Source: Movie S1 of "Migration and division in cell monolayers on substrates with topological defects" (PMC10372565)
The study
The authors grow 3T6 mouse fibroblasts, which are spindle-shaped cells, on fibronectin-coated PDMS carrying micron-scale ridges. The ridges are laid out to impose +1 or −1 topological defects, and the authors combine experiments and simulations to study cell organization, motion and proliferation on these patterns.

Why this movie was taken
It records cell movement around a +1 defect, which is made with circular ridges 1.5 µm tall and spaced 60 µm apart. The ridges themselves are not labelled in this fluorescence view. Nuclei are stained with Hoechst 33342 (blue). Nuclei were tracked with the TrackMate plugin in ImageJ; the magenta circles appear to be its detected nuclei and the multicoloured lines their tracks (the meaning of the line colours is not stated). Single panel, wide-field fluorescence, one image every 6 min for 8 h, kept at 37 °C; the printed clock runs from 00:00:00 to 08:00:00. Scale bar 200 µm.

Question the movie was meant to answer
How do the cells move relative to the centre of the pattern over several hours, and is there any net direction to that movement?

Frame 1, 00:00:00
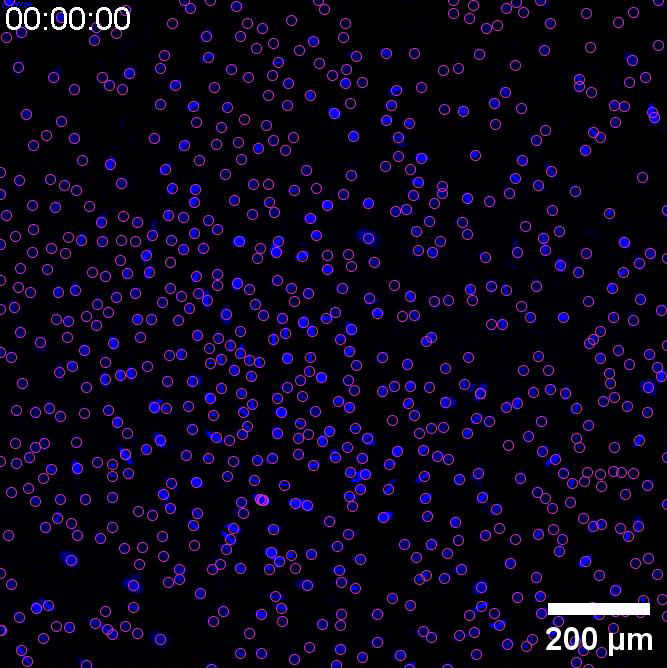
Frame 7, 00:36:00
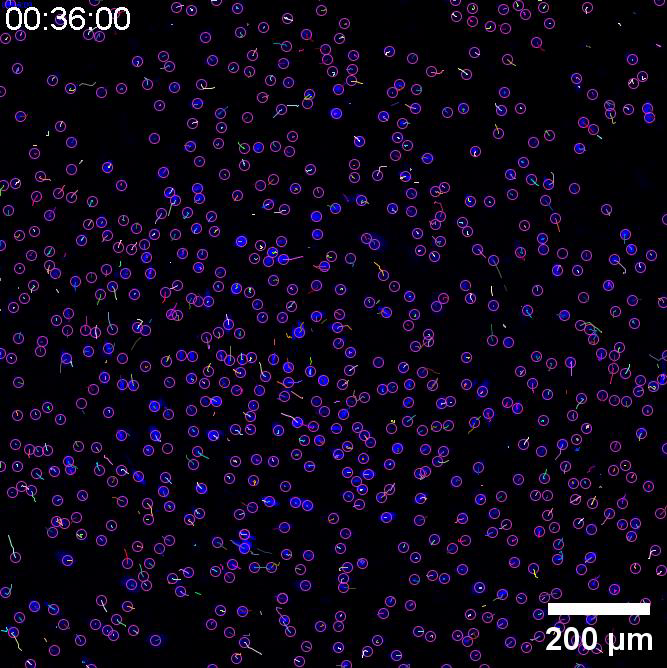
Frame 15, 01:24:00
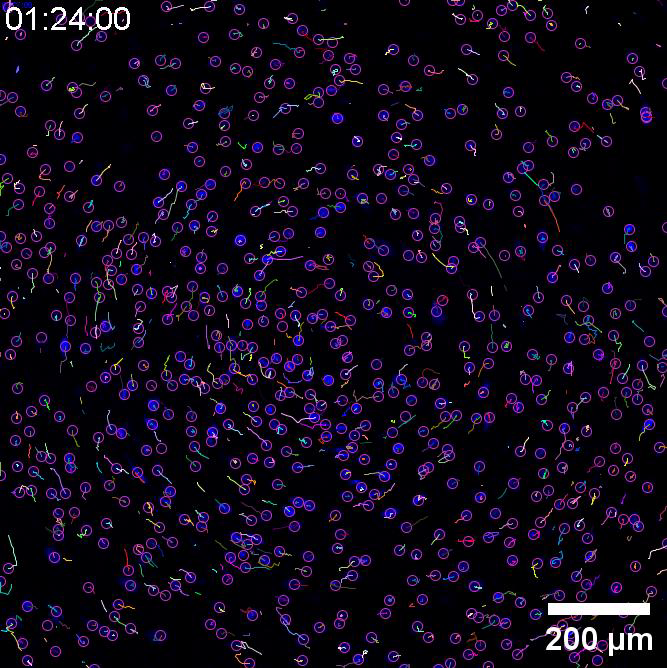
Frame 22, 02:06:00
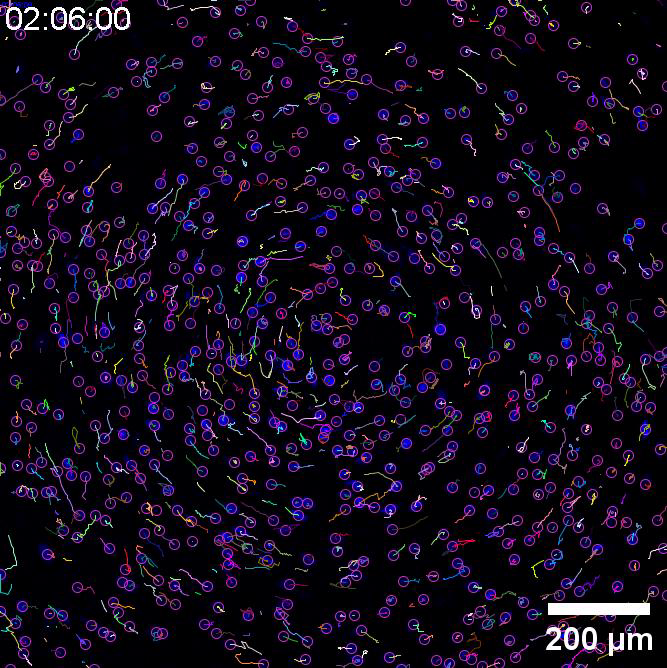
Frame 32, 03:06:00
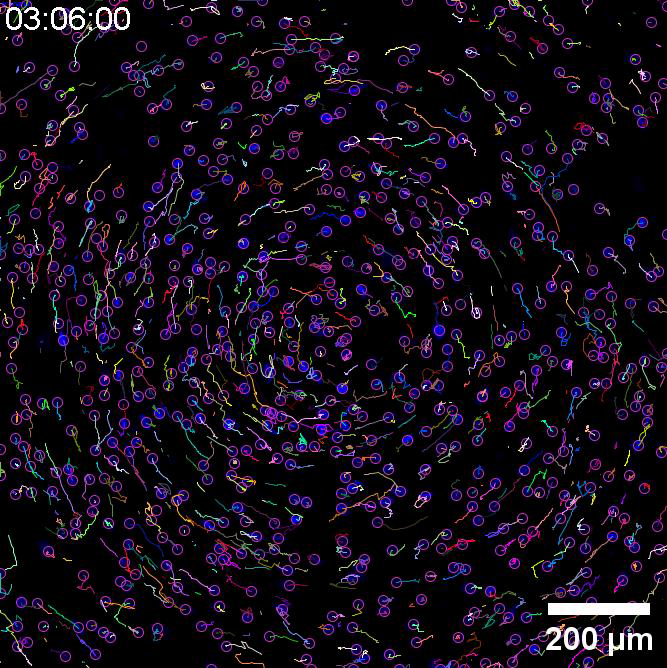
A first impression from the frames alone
Heading is shared along a ring but not across rings. From the notes: neighbours on the same ring move the same way about 65% of the time, whereas side-by-side neighbours agree only about half the time, and counterflow is seen in every sector. Inference: polarity may pass front to back, through following or contact inhibition at cell tips, with little drag between flanks. That would create short one-lane trains that cancel over the pattern. Alternatively, local free space could produce the same correlation.

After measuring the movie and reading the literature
Cells match direction along rings, not across
In one movie, fibroblasts on a ringed surface tended to move the same way as a cell just ahead or behind on the ring (220 of 326 pair readings) but not as a cell beside them (163 of 368); the authors' own simulations show a similar contrast without any rule to follow a leader.

What could not be tested comes first. There is only one experimental movie, so replication is untested; no cell outlines, junctions or forces are imaged, so cause is untested; and matching for sparse density left just 14 along-ring pairs, of which 7 agreed.

What is seen: fibroblasts on concentric ridges move along the rings with no net rotation. I re-detected and conservatively re-linked the TrackMate circles. At 30-50 µm, 220 of 326 along-ring pair readings shared a heading (interval 58-76%), against 163 of 368 cross-ring readings (36-54%); shuffling within sector, time and radius gives 51%. Agreement falls as the bearing turns from tip-to-tip to side-by-side, and in all 10 subsets by quadrant, time or radius the along value exceeds the cross value, though several single intervals reach one half. Without a speed threshold the along value is smaller, 58%. Close side neighbours in the same groove agreed in 43 of 107 readings at 20-30 µm, but 56% at 10-20 and 30-50 µm with wide intervals, so weak flank agreement is not excluded. Drift and identity swaps do not explain the contrast.

The mechanism is only partly supported. With strict links, a near neighbour coming toward a cell predicts its later motion and one moving away does not, which favours pushing or tip repulsion over following. But the contrast is not significant with loose links, and at 60-120 µm away-moving neighbours do predict motion, which keeps following alive. Free space judged from nuclei explains little.

The authors' simulations have crowding, elongated shape and polarity that follows recent displacement, but no following rule. With ordinary links 3 of 3 show the contrast, about 63-72% along and 50% across. Under the strictest links only 1 of 3 clearly keeps it. They also differ from the experiment: close flanks agree slightly in two of them, and they lack its excess of separating over converging pairs. Crowding with persistent motion is therefore a plausible explanation, not a demonstrated one.

The paper reports 'short-range correlation of velocities' and colours headings in Fig. 1G and SI Fig. S1; I found no directional breakdown in what I read. Grooved endothelium forms wide, junction-dependent antiparallel streams. What remains new is the along/cross split and its short range in one fibroblast movie: a modest new case of a known kind. Raw tracks from the ten patterns behind Fig. 1H would settle replication.

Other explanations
1. Contact following: about 20%. At 20-60 µm beta_away is 0.003-0.033 with every interval reaching zero (one barely, -0.000 to 0.072), but it is positive at 60-120 µm with strict links. Not excluded.
2. Contact inhibition at tips: about 15%. Rare convergence and the toward-neighbour effect fit it equally well; but separating pairs are also below the 25% chance level at 30-50 µm (0.202), so co-movement is also present.
3. Local free space: about 10% as the main cause. Crowding asymmetry hardly predicts heading (r=-0.054, n=7393); regressing it out leaves 0.660 along and 0.485 across. But this uses nuclei, not cell outlines. The first reader's density-matched refutation test is inconclusive: dense surroundings 0.658 (n=260) against 0.494 (n=257), sparse 0.50 (n=14) against 0.36 (n=22).
4. Artefact: <5%. Drift would correlate both directions; swaps are limited by strict links; sector shuffling gives 0.51. Sister cells separating would lower the along value.
Ridges set an axis, not a sign, so they alone do not give shared heading (inference).

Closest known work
Nearest opened besides the source: PMC9120158 (passages). Endothelial monolayers on microgrooves form antiparallel streams 100-150 µm wide and about 300-450 µm long that need cell-cell junctions. Same: heading shared along the guidance axis, opposite motion beside it, no net flow. Differs: endothelial, many cells wide, long-range, junction-dependent; here fibroblasts on rings, correlation mostly within 50 µm.
PMC10372565 (source, opened in part): reports short-range velocity correlation and models it; does not, in what I read, split it by direction. What is left as new: only the along/cross split and its range, in one movie.
PMC7213982 (abstract only): contact following in Dictyostelium gives polar bands; here there is no net polar order.
PMC11459176 (abstract only): intercellular friction and flow correlation in a model.
Searches covered titles and abstracts only and found no measurement of this anisotropy in fibroblasts on rings.

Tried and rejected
First circle detector picked up coloured tracks (692 rising to 1165 detections); replaced by ring completeness. One refinement script returned no output and was rewritten. Simple ahead/behind lag averages suggest front-rear asymmetry but are confounded by rare converging pairs; replaced by regression, whose toward/away contrast is not robust to looser linking. Free space as measured from nuclei rejected as main cause; density matching inconclusive. An opposite-heading signal between flanks was looked for and not established: most intervals include 0.5. SI experimental patterns inspected by eye only. No tool calls remained for further tests.

